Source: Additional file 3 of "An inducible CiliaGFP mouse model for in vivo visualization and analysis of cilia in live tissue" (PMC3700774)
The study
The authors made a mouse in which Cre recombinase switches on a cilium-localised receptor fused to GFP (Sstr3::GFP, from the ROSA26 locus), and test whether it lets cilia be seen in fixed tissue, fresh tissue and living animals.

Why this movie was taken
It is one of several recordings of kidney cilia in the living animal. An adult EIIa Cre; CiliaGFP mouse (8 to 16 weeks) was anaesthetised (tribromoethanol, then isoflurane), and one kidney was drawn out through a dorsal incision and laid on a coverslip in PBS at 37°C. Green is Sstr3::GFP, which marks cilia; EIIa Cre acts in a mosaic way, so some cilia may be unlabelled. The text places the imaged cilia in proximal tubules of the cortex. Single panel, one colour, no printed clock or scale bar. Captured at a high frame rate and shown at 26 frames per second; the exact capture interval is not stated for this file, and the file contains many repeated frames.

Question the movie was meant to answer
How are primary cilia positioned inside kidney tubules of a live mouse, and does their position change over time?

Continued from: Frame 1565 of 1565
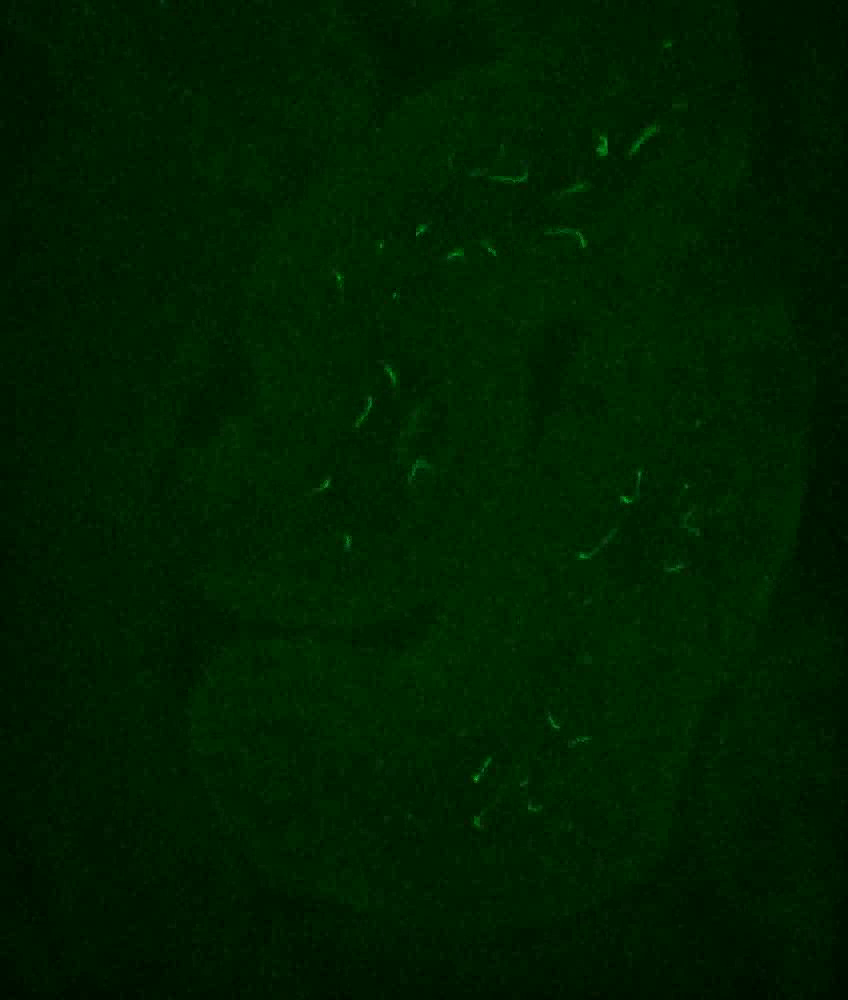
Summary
Cells of this kidney tubule, probably proximal, each anchor a non-motile primary cilium that projects into the lumen. Sstr3::GFP concentrates in the ciliary membrane, so shafts stand out from dim cell bodies. From frame 1 the cilia are mostly bent, and they keep their sites to frame 1565 (about 60 s of playback; real elapsed time is unknown). Upper- and middle-limb cilia rock together about every six frames, roughly four times per second of playback, between flatter and more lifted postures. A slower shift of the whole tissue, about every sixteen frames, is probably breathing. The rocking is stronger at times, as near frame 850 (33 s), and from about frame 1420 (55 s) it grows cycle by cycle. From about 1510 to 1534 (58–59 s) several cilia stand upright or lean past it, and by 1549 (just under 60 s) most regain their bends. Elastic shafts pivoting under a pulsing load, probably filtrate flow driven by the heart, fit best, but flow is never seen.

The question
Largely, yes. Labelled cilia lie inside the tubule outline, anchored, mostly bent and pointing in varied directions (frame 1). Their attachment sites do not visibly change, but shaft posture does: rhythmically throughout, then strongly and reversibly (frames 1485–1549). The upper and middle limbs rock in near-synchrony, while far- and lower-limb cilia mostly move with the tissue until the late swing. Free arms move more than the wall, and the tissue stays displaced after the cilia recover, so the movement is real. A commentary on this mouse reports flow holding kidney cilia flat and pulsatile, coordinated motion at reduced heart rate [PMC3700750], and in a companion recording the rocking stops when the animal dies. This movie alone does not show the cause, the true rate or three-dimensional angles, because flow and heartbeat are not recorded and capture timing is unknown. Mosaic Cre may also hide some cilia.

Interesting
1. The late swing grows out of the regular rocking: lifts increase until the cilia no longer return to flat. The usual bent shape may therefore be partly flow-loaded, with flow slackening between pulses and perhaps briefly stopping or reversing. Confident of pivoting, less of flow. Test: image a filtered dye or particles with the cilia while recording the electrocardiogram and breathing, and briefly obstruct the tubule or ureter.

2. Recovery is staggered over about fifteen frames: a middle-limb shaft lengthens first, then upper-limb cilia, then a far-limb hooked cilium. A flow change travelling along the tubule, or differing stiffness, could do this; depth differences could mimic it. Low confidence. Test: fast volumetric imaging with known timing and a traced tubule path.

3. Ordinary rocking is clear in the upper and middle limbs, yet the large hooked pair hardly bends until the late swing. Local flow, angle to the flow or stiffness may differ between cilia. Low to moderate confidence, because bases are unmarked. Test: label basal bodies and measure bending under calibrated pulsing flow in isolated perfused tubules.

